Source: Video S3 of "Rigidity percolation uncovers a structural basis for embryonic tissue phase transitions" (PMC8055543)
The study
The authors image the early zebrafish blastoderm, map which cells touch each other, and analyse these contact networks alongside measurements of tissue mechanics.

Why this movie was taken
It shows the central blastoderm of an embryo overexpressing Chk1 (mRNA injected at the one-cell stage), a treatment known to slow the cleavage cycle and used here to perturb cell division timing. Left: 2D confocal section of deep cells with nuclei in blue (H2B-GFP), membranes in black (membrane-RFP), interstitial fluid in cyan (injected fluorescent dextran), and the contact map overlaid as light lines joining cells with no fluid between them. Right: computed rigidity analysis of the same map: floppy areas gray, rigid areas green, largest rigid cluster (Giant Cluster) red, second largest orange. A header tag marks time points as rigid (purple) or floppy (yellow). Interval 4.5 min; printed clock from -60 to 120 min, with 0 the onset of blastoderm spreading (doming). Scale bar 50 µm.

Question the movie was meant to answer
How do the cell contacts and the computed rigid and floppy areas behave over time and across the field in a Chk1-overexpressing embryo?

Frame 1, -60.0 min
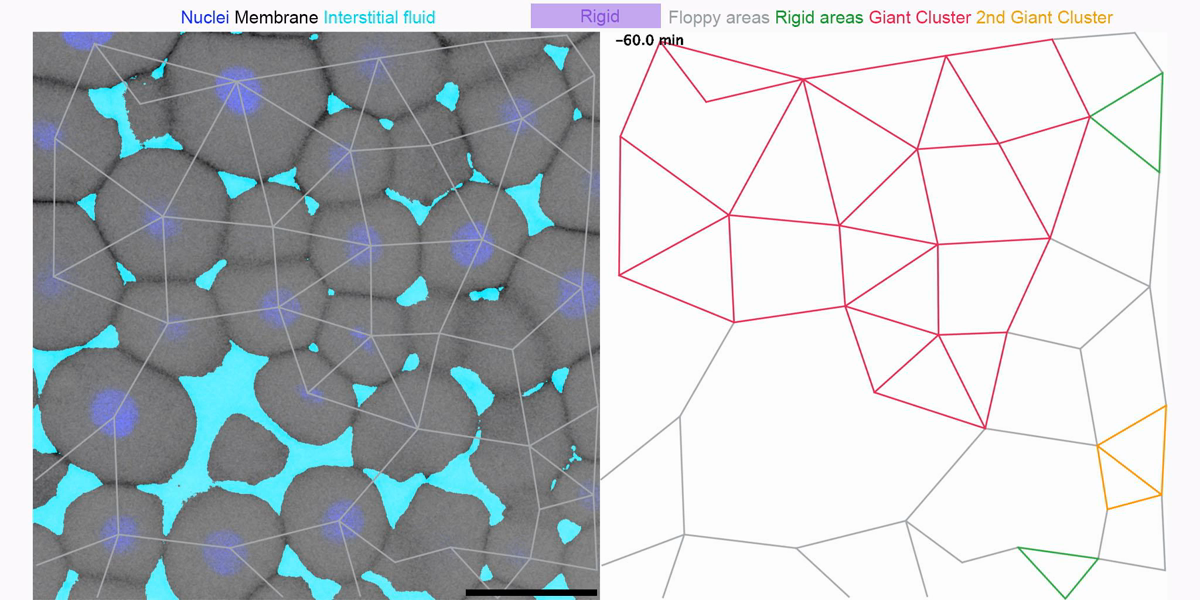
The blastoderm is a mound of loosely adherent deep cells bathed in interstitial fluid. Cadherin-based adhesion pulls neighbours into contact while cortical tension rounds them up, and the balance determines how much surface they share. Each contact also constrains movement: in simple planar network models, rigidity spreads across the tissue once cells average about four contacts (PMC13278970), so losing a few links can leave large areas floppy. Earlier work in normal embryos found that the blastoderm becomes transiently more fluid around doming, as cells rounding for division loosen their contacts. Chk1 slows the cleavage cycle, so this embryo tests how division timing shapes that connectivity.

An hour before doming, the tissue is scored rigid, but unevenly. Where cells press together along flattened borders, dextran is confined mostly to small pockets at cell corners, and the triangulated contacts form one Giant Cluster holding about half of all mapped links. Beside it, rounder cells border wide fluid channels, and their sparse, chain-like contacts are computed as floppy; only small rigid patches lie elsewhere. The cells are large and uneven, mostly about 30–60 µm across in this section, as expected after few cleavages. Most visible nuclei are round, suggesting interphase, though cells without one may simply be sectioned off-centre, which also blurs true cell size.

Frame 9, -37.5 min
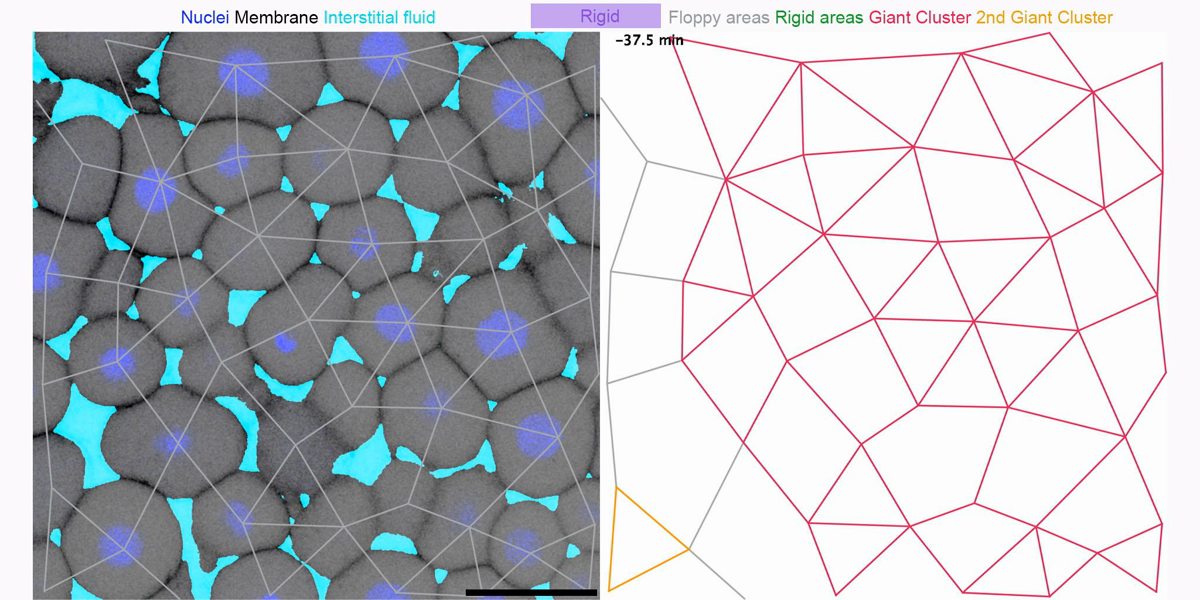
The deep cells are knitting into a more continuous contact network, so the Giant Cluster spreads from one part of the tissue across most of the field. In the formerly floppy region, the wide fluid channels break up into smaller pockets as neighbours meet. By -51 min most of the gain is already computed; links along one flank stay sparse and floppy, and a lone rigid triangle sits beyond them. A handful of added contacts is probably enough to join rigid patches, though cells moving through the optical section could also add or remove links.

This happens while some cells divide. A few show compact, plate-like chromatin, two of them close together at -46.5 min, while most neighbours keep round interphase nuclei. Near one of these, smaller cells now lie, probably its daughters. Such scattered mitoses may loosen contacts only locally: one cell with condensed chromatin has a fluid crescent along one side yet remains linked elsewhere within the Giant Cluster.

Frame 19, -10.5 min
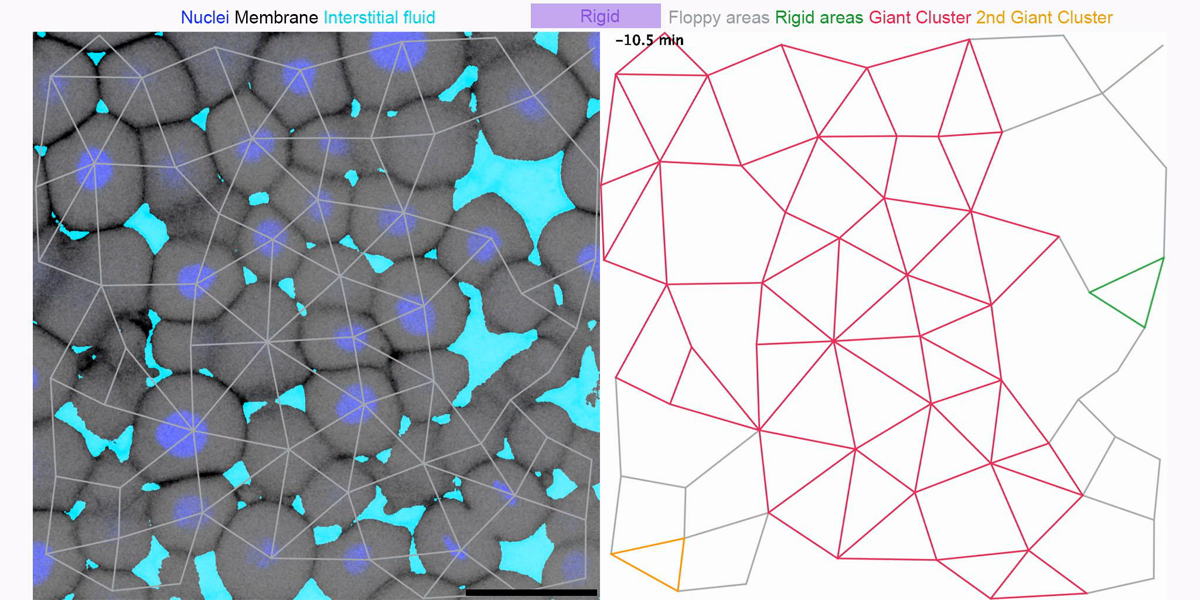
The deep cells loosen some contacts while making others, so floppy areas shift around the field without the tissue as a whole losing rigidity. The formerly floppy flank largely joins the Giant Cluster, while the opposite flank opens into wide fluid spaces bordered by sparse, floppy links. The network thins first: by -28.5 and -19.5 min the cluster has large open polygons, and a fluid channel cuts into it. By -10.5 min neighbours have met again and the central cells form dense triangles. At -33 and -24 min the displayed map is carried over unchanged, so it says nothing about those moments.

Division remains staggered, and two cells complete it here. At -28.5 min a rounded cell beside a large fluid gap carries a metaphase-like plate; by -24 min a furrow pinches it in two, and by -19.5 min the daughters press together and against neighbours, so contact loss around a division can be brief. A larger cell ringed by extensive fluid at -19.5 min still has a round, interphase-like nucleus, but at -10.5 min two parallel chromatin plates lie there in one waisted outline, an anaphase. That cell was therefore probably rounding ahead of mitosis, so a round nucleus does not rule out mitotic loosening. The dividing cell is already linked into the Giant Cluster, and the interphase neighbours of such staggered mitoses probably keep the network connected.

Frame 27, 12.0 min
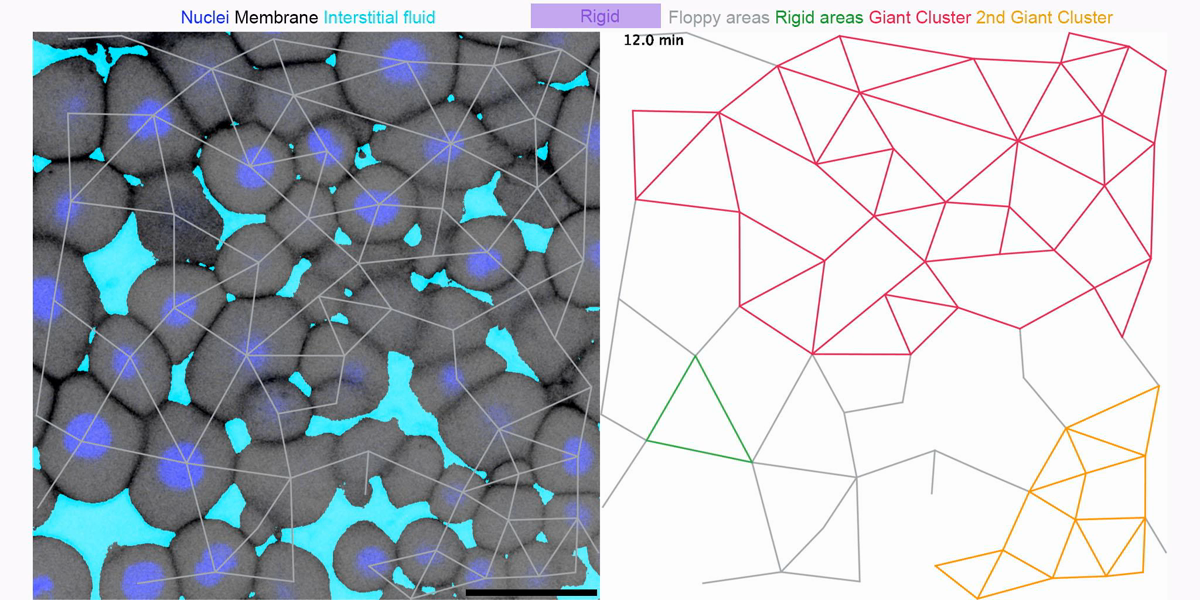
The blastoderm loses tissue-scale rigidity at doming onset, then partly regains it. At -1.5 min fluid pockets open between cells across the field, and the Giant Cluster that held three quarters of the links at -10.5 min shrinks to a few cells. Many triangles survive, and interior cells still average about four contacts, but shared single cells or lone links join the triangles like hinges, so small groups could pivot relative to each other. Such collapse with so many contacts left is expected near a connectivity threshold.

The openness does not last: by 3 min many central gaps have closed, and by 7.5 min neighbours press together and dextran has fallen from about 12% of the section to 9%. The floppy tag shown then is carried over, so cells had probably re-knit well before it changes. Membranes are also fainter and blurrier at -1.5 min than before or after, so a shift of depth may exaggerate the loss.

Most visible nuclei stay round, so a synchronous mitotic wave is not evident. Rounding just before or after mitosis, or weaker adhesion, could contribute. Staggered division therefore did not protect connectivity throughout, as I had suggested.

By 12 min reconnected neighbours rebuild a large Giant Cluster on one side, while smaller cells, probably from further divisions, form a separate rigid cluster; wide fluid gaps keep the tissue between them floppy.

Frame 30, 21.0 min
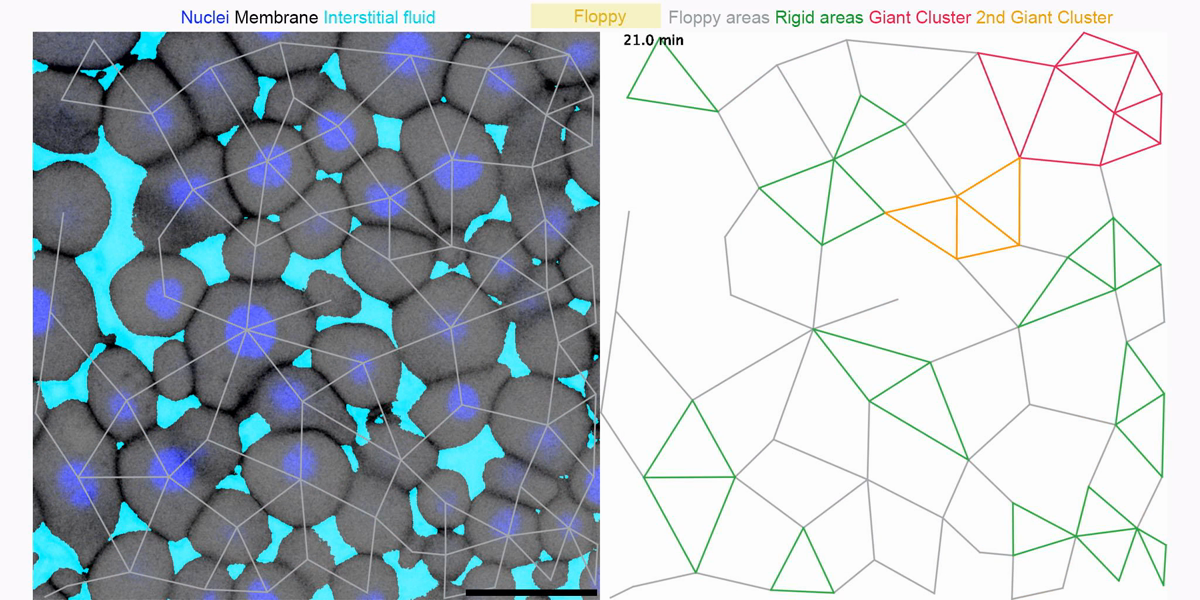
The blastoderm turns floppy again, so the recovery at 12 min was temporary. The large Giant Cluster breaks up, leaving only a small group of cells at one edge, and the separate rigid cluster of smaller cells also fragments. What remains is small islands of triangulated contacts, connected by single cells or open polygons that give little resistance to shear.

The cells have not simply drifted apart. Where wide fluid spaces lay, some neighbours now meet, while new gaps open within the formerly rigid region; around one rounded cell, fluid replaces most of its border. Fluid and contacts are thus redistributed, and losing key cross-links probably matters more than total separation.

Visible nuclei remain mostly round, with no clear metaphase plates, so mitosis at this instant does not explain the loss. Weaker adhesion, recent divisions or cell movement through the section could. Rounded cells with gaps are already present at 16.5 min, but that map is carried over, so the switch cannot be timed precisely.

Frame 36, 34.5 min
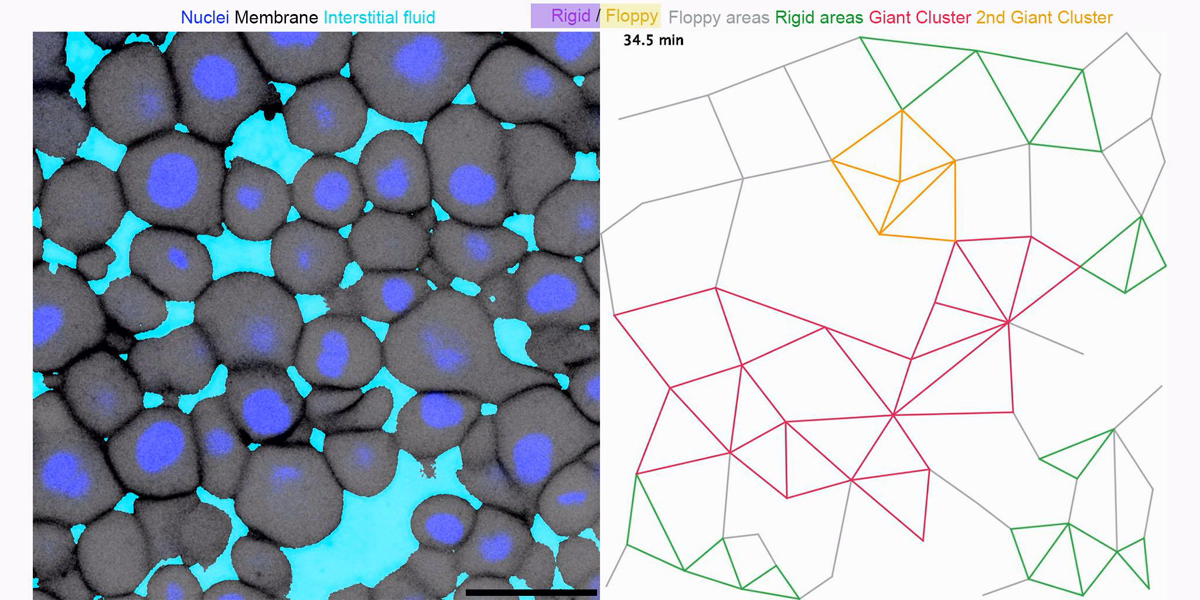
The blastoderm regains rigidity only in part, leaving stiff and soft tissue side by side. By 30 min, central cells that were isolated triangles at 21 min have made enough cross-linking contacts to form a Giant Cluster that stretches across much of the field, though it holds only about a third of all links. Its most-linked node is not a large cell but a thin, nucleus-free sliver wedged between nucleated cells, so part of this bracing rests on a cell barely caught in the section. A large nucleated cell nearby is a second hub. The second cluster touches the Giant Cluster through a single shared cell, so the two could still pivot, and open chains of cells elsewhere remain floppy. This explains the mixed tag and again suggests a network close to its threshold.

The 34.5 min map is carried over from 30 min, but the cells have moved on: a wide fluid space opens between the Giant Cluster's margin and the smaller cells beyond, where only sparse links ran, while another gap narrows. The fluid's total share hardly changes, so it probably gathers where contacts are weakest. One small cell among those beyond the gap carries a metaphase-like plate at 34.5 min and remains pressed against neighbours. Several other nuclei are lobed, elongated or compact; some may be recently divided, but section angle could also explain this.

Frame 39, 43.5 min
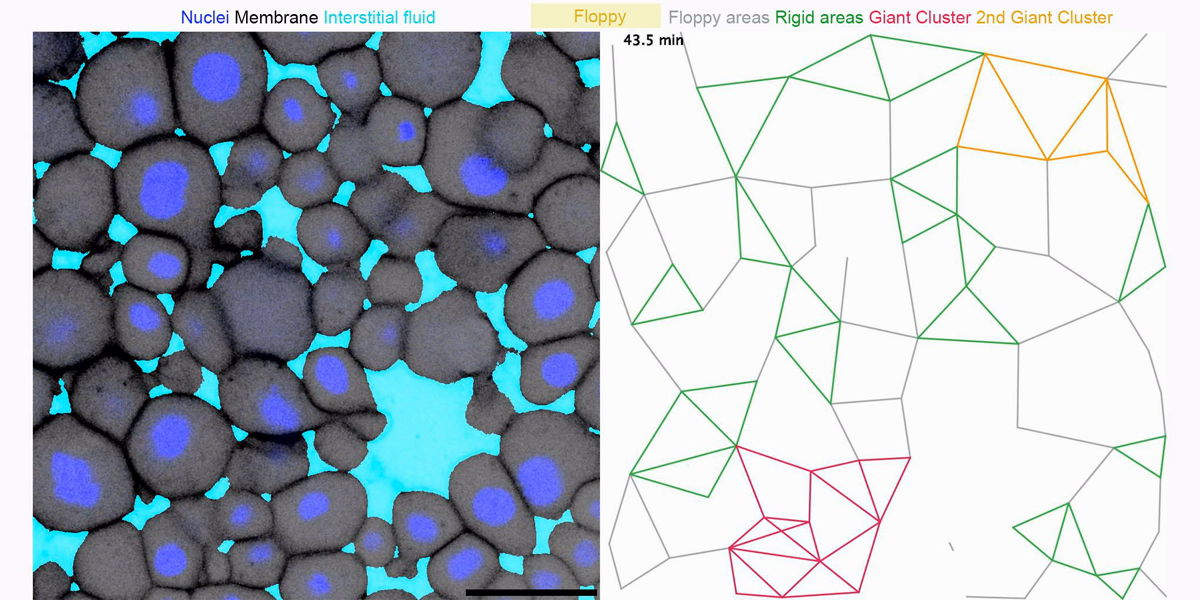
The blastoderm loses tissue-scale rigidity again, so the partial recovery was another short-lived excursion. At 39 min the Giant Cluster, which had crossed much of the field, is reduced to a compact group of mostly smaller, tightly triangulated cells near one margin. Elsewhere, rigid islands hang together through lone links and open polygons. Many contacts survive, which again fits a network hovering near its threshold.

The soft zone is centred on the fluid-filled gap. As it extends toward the middle of the tissue, one nucleated cell rounds up, bordered by fluid and held by few links; by 43.5 min that cell is no longer recognisable there and fluid occupies the space. It probably moved out of the optical section. Meanwhile cells close the far end of the old gap, and dextran stays at about 12% of the section although the pool grows, so fluid is being displaced, not simply added.

Mitosis is beginning as well. By 43.5 min a large central cell has H2B signal spread through its cytoplasm and no nucleus, consistent with nuclear envelope breakdown, yet it keeps broad borders with its neighbours. A smaller cell holds a compact chromatin mass. Neither accounts for the widespread loss scored at 39 min, so weak adhesion or cell movement may contribute. The 43.5 min map is carried over from 39 min, so it cannot score these last rearrangements.

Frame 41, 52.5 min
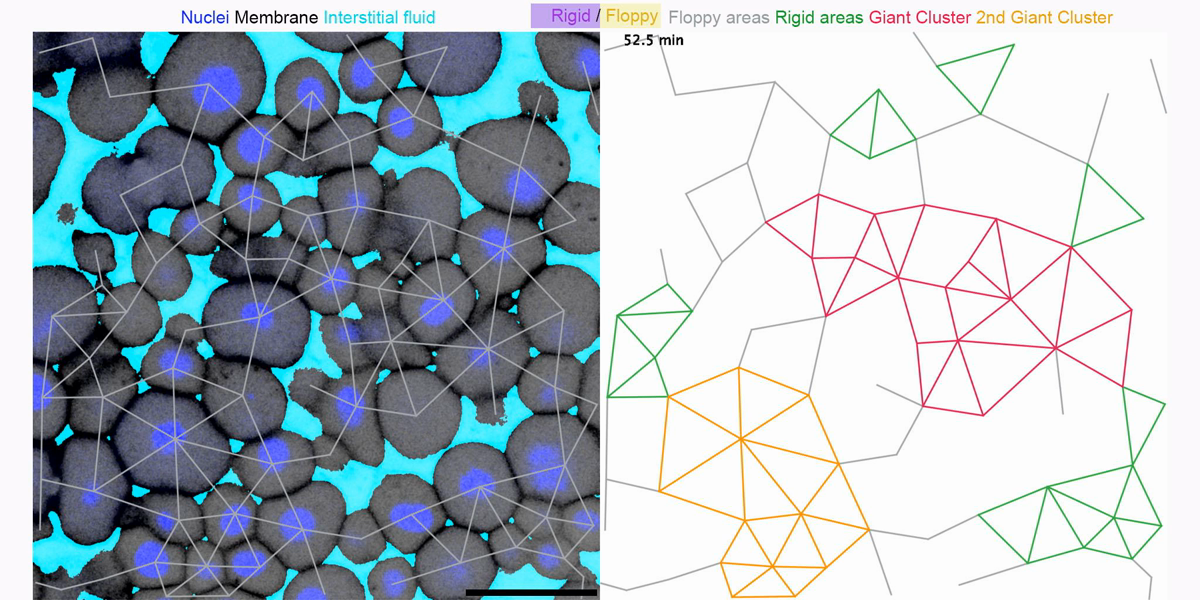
The blastoderm recovers rigidity in part, as two separate stiff patches, while several large cells divide. Cells converge on the fluid-filled gap, which has already narrowed by 48 min, while neighbours on its central side press together with only small corner pockets of dextran. The 48 min map is carried over and misses this. By 52.5 min these formerly fragmented cells form the Giant Cluster, braced by one highly connected cell. A second large cluster overlaps the site of the old one, but only chains of single, floppy links join the two, so each could probably move as a block.

Three large cells are in mitosis together at 48 min. The central cell with diffuse H2B signal now shows a condensed chromatin clump, and by 52.5 min a small nucleus is re-forming in it while it stays linked within the Giant Cluster. A second, at the margin, replaces its lobed nucleus with a condensed clump and then becomes narrower, still linked to the second cluster. A third, on the loose flank, rounds up with diffuse signal and then takes a two-lobed outline amid fluid and sparse links; it is probably dividing, perhaps tilted to the section, although two overlapping cells could look similar. Division thus coincides with contact loss on the flank but not in the packed tissue. Fluid also opens around cells at opposite flanks.

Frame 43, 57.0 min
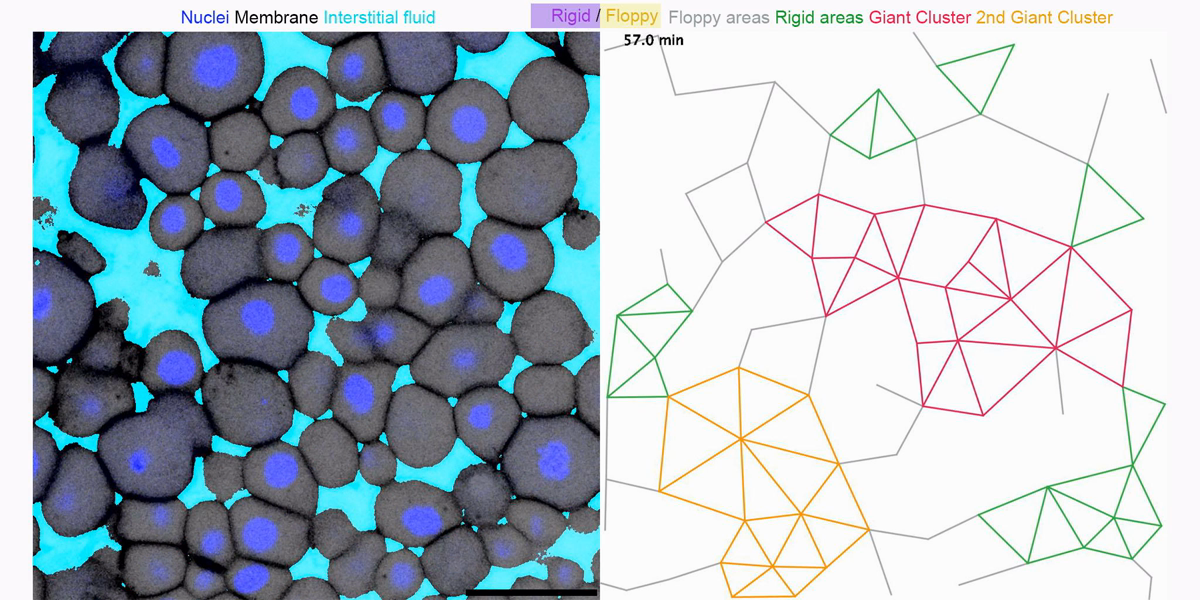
The blastoderm redistributes its contacts again as large cells finish dividing. The two-lobed cell at the loose flank is now replaced by two cells meeting along a border: one has a compact oval nucleus, the other only diffuse H2B signal, as if its nucleus lies mostly outside the section. This supports the tilted division I proposed over two overlapping cells. The daughter with the oval nucleus already presses against several neighbours, so contact loss around a division may be short-lived.

The many-linked cell at the centre of the second cluster is dividing too. Its large nucleus is replaced by one compact chromatin mass amid diffuse H2B signal, and its outline is indented into two lobes, yet it still presses against most of its neighbours. A hub can therefore divide without coming free.

Beside the flank pair, interstitial fluid merges into a wide pool where two cells had bridged the flank to the tissue's interior. Both cells are no longer recognisable there, so they have probably moved out of the section. Fluid also opens between cells at the Giant Cluster's edge, though several central neighbours stay pressed together; its share of the section rises from about 14% to 16%.

The 57 min map is carried over from 52.5 min and still draws links across the new pool; whether either stiff patch survives is therefore unscored.

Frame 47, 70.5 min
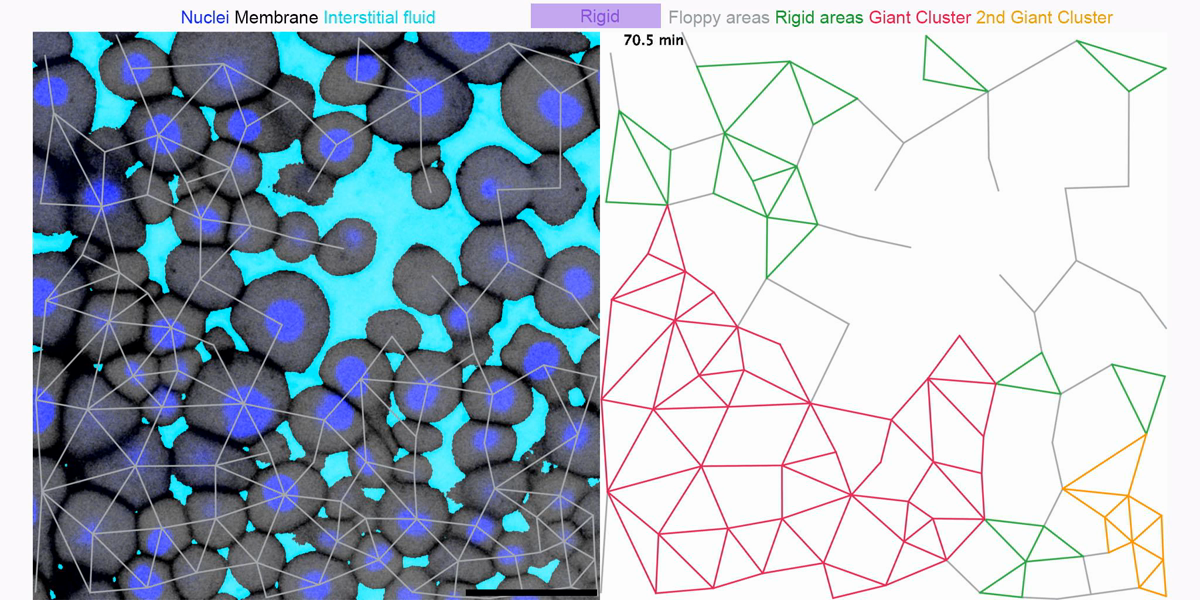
The blastoderm regains tissue-scale rigidity by separating into a compact, well-connected region and a loose, fluid-rich one. By 61.5 min a fluid channel has opened through the former Giant Cluster, leaving only fragments of it, while the second cluster's region gains contacts and becomes the new Giant Cluster. By 70.5 min cells fill the flank pool beside it, and the cluster extends across the half of the field rich in small cells, where interlocking triangles earn the rigid tag.

The channel has meanwhile widened into a large pool, so interstitial fluid is probably displaced from where cells pack to where contacts are failing, though flow through other depths is possible. One large cell beside it rounds up, keeping two links despite its round, interphase-like nucleus, so contact loss need not require mitosis. Farther out, a waisted cell profile with one small, compact nucleus may be dividing, or may be two touching cells. No new view separates 61.5 from 70.5 min, so the order of compaction and pooling is unresolved.

